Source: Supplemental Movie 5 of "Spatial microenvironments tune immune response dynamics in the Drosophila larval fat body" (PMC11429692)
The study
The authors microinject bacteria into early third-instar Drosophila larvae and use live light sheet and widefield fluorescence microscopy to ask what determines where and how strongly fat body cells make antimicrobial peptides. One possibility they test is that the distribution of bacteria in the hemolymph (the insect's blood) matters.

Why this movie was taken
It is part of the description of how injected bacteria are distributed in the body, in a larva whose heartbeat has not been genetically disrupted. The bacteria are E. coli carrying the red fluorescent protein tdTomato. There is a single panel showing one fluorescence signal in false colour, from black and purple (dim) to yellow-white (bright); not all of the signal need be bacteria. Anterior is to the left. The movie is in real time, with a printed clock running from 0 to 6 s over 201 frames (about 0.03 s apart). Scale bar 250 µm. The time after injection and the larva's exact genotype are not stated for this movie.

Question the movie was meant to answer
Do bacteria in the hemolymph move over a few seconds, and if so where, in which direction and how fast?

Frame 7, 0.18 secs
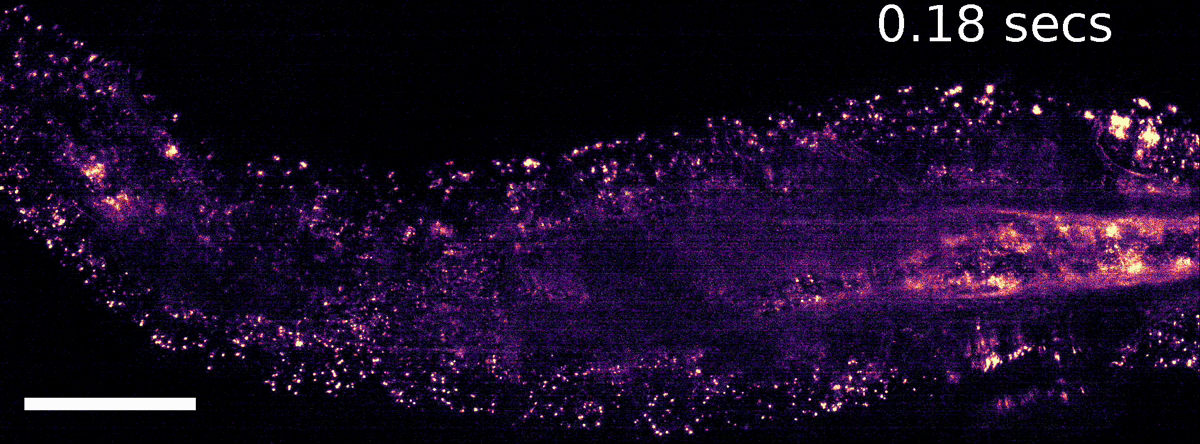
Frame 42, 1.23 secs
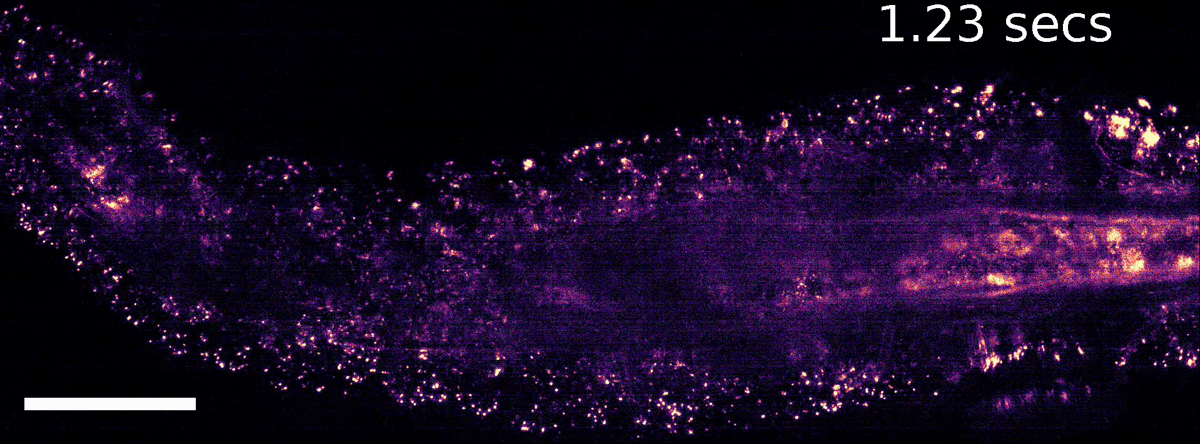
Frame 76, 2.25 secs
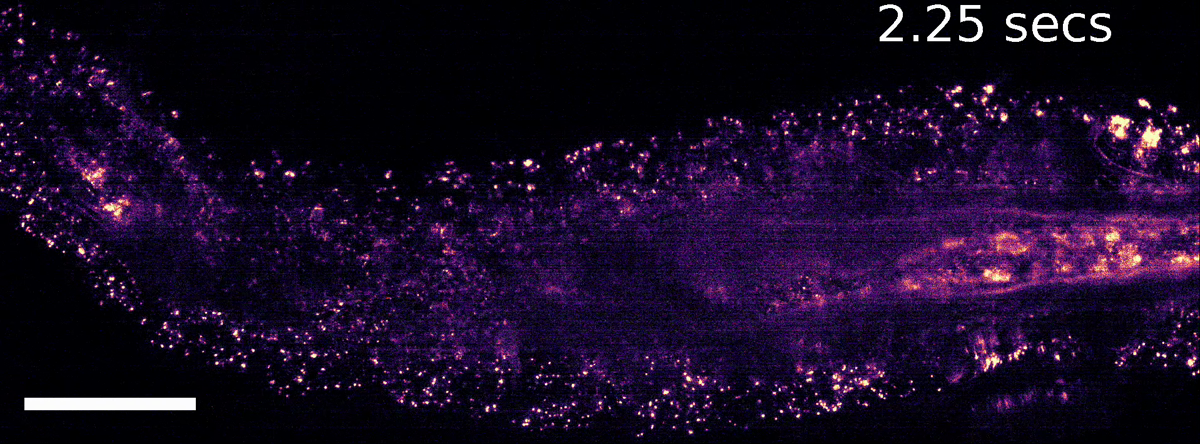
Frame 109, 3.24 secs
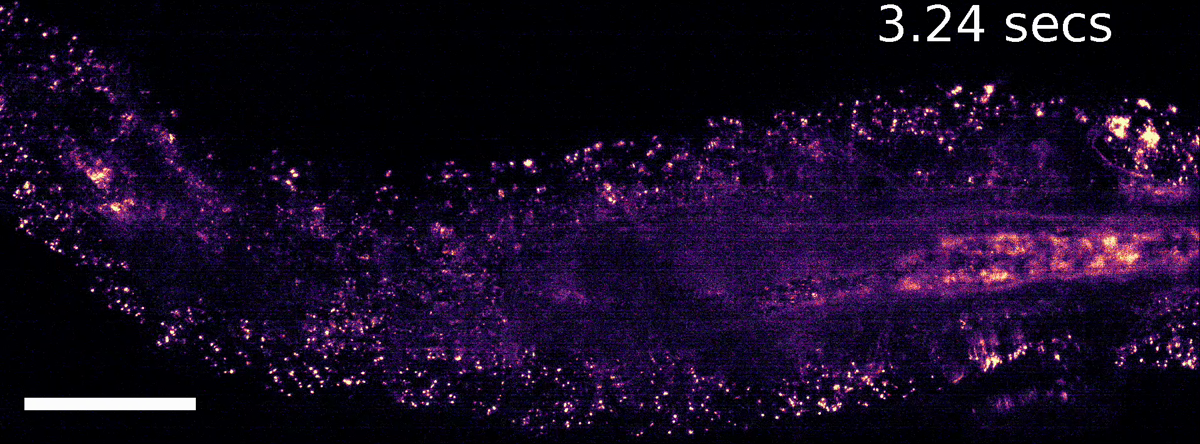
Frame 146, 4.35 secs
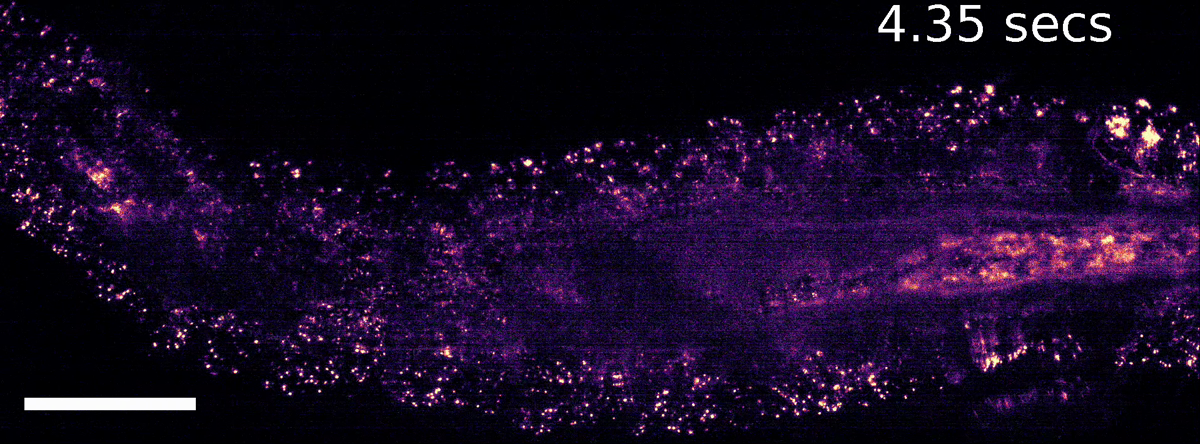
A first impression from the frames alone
The heart narrows first and slows a few beats later, passing from one steady beating state to another. Seen: the clump rows start drawing inward at about 1.8 s. The beat is still about 0.14 s long up to 2.19 s. Closures at 2.52, 2.70, 2.91 and 3.12 s then mark longer beats, and the kymograph shows a regular period near 0.19-0.2 s to the end, with no recovery. The change looks like a graded passage over a few beats between two regular rhythms, not irregular beating. Inference: because the geometry changes before the rate, reduced wall stretch may slow the pacemaker. For example, the alary muscles that suspend the heart could change tension. Alternatively, one neural or muscle command could drive both with different delays. With 0.03 s sampling and a single event, the order is suggestive only.

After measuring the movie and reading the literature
Fly larva's heart slowed as its body shifted
In one fly larva, filmed once, the bright rows beside the heart drew together while the beat interval lengthened by about half over six seconds; the sharpest slowing came within one or two beats of a sudden shift of the head toward the tail.

This is one event in one larva, and what caused it cannot be tested here: no imposed stretch, no muscle label, no nerve block, no second event. The only other heart seen to change rate, a wild-type one, showed no resolved narrowing.

The slowing itself is real. Timed from motion of the bright posterior midline tissue, the beat interval lengthens from about 135 ms to 190 ms by 2.6 s and 210 ms by 6 s, in three stretches of the heart. The flanking rows of clumps converge by about 18 px, 26 µm.

The claimed order holds only in part. The rows creep together from the start and accelerate near frame 60; the beat's own acceleration is placed at frame 60.5, with a wide interval of 41 to 70. By 2.09 and 2.24 s the interval is already 153 and 156 ms. The midpoint of narrowing precedes that of slowing, frame 74 against 81, but if position and period are related by a curve the best lag is zero. The later rhythm is not steady either; it goes on slowing.

The first reader missed a body shift. At frames 77-82 the head clump jumps about 4 px toward the tail and a posterior heart clump moves about 5 px toward the head. The largest step in period follows within one or two beats. Not everything fits: other heart clumps drift more gradually from frame 60-65, nearby body-wall marks stay still, and before frame 60 head and heart move slightly apart while the beat is already slowing.

What moved the rows? In a larva whose heart lacks myosin, such rows also converge, without a heartbeat, around body contractions. So heart contraction is not required. Body-wall or alary muscles are plausible, not shown. The rows are probably pericardial cells, so wall stretch was not measured, and dimming near frame 83 suggests some tilt out of the light sheet.

Movement slowing the pacemaker, one command driving both, anaesthetic recovery and coincidence all remain. Wave direction stayed posterior to anterior. The source paper gives only a rate around 4 Hz; Figure 4 and the passages read plot no beats. Mechanical effects on rhythm are known in adult fly hearts and mammalian pacemakers, with opposite signs. What is left as new is one beat-by-beat record in an intact larva, worth repeating over many body contractions.

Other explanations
1. Mechano-electric slowing through lower wall stretch, about 20%. For: rate falls with narrowing, fitted lag zero to short. Against: stretch unmeasured; rate keeps drifting after width settles; wild-type rate shifts without resolved narrowing. Sign fits vertebrate pacemaker stretch (PMC8382116), but in adult fly hearts hypotonic swelling lengthened diastole, the opposite direction (PMC9515499).
2. Common neural or hormonal command, or anaesthetic recovery, about 35%. For: ether is used in the study; late drift persists after the movement. Against: no direct test.
3. Independent rate drift plus coincident movement, about 35%. For: rate shifts in the wild-type panel; drift before and after the movement; only one event. Against: largest step falls within one or two beats of the jump.
4. Pure imaging artefact or altered frame rate, about 5%. Against: uniform clock, no repeated frames, opposite tissue movements, three regions agree.
5. Switch of wave direction, about 5%. Against: posterior first, anterior last before and after; the intermediate profile does change.

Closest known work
Nearest: PMC9515499 (opened, passages): adult Drosophila hearts under osmotic and pressure stress; control hearts lengthen diastole under hypotonic swelling. Same: mechanical load linked to rhythm. Differs: adult, dissected, swelling, imposed load. Left as new: one beat-by-beat record in an unopened larva with tissue displacement alongside.
PMC8382116 (opened, passages): mammalian pacemaker tissue speeds up when stretched. Same: sign of the stretch idea. Differs: vertebrate, imposed stretch.
PMC10822924 (opened, passages): alary muscle review; speculates that alary stretch is sensed during locomotion. Differs: no beat record in the passages read.
PMC7189670 (opened, passages): larval movement, and heart rate in dissected larvae; states that 24B-Gal4 channelrhodopsin activation can speed or stop the heart. Differs: no spontaneous width-and-rate record.
PMC2944847 (search opening only): mosquito abdominal contractions aid haemolymph flow.
No beat-by-beat record of rate against heart displacement in an intact larva was found; searches cover open papers' titles and abstracts only.

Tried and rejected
Repeated or spliced frames (none). Half-maximum upper edge (jumps between lines after frame 83, discarded). Gradient edge per column (jumped between features, discarded). Fixed narrowing-to-slowing delay (model-dependent). Reversed beat direction (not supported). Narrowing in the wild-type movie (about 1 px in lines flanking the heart, not resolved). One early-window period estimate there failed on the upper line (1.6 s) while the lower line and PC gave about 0.36 s.

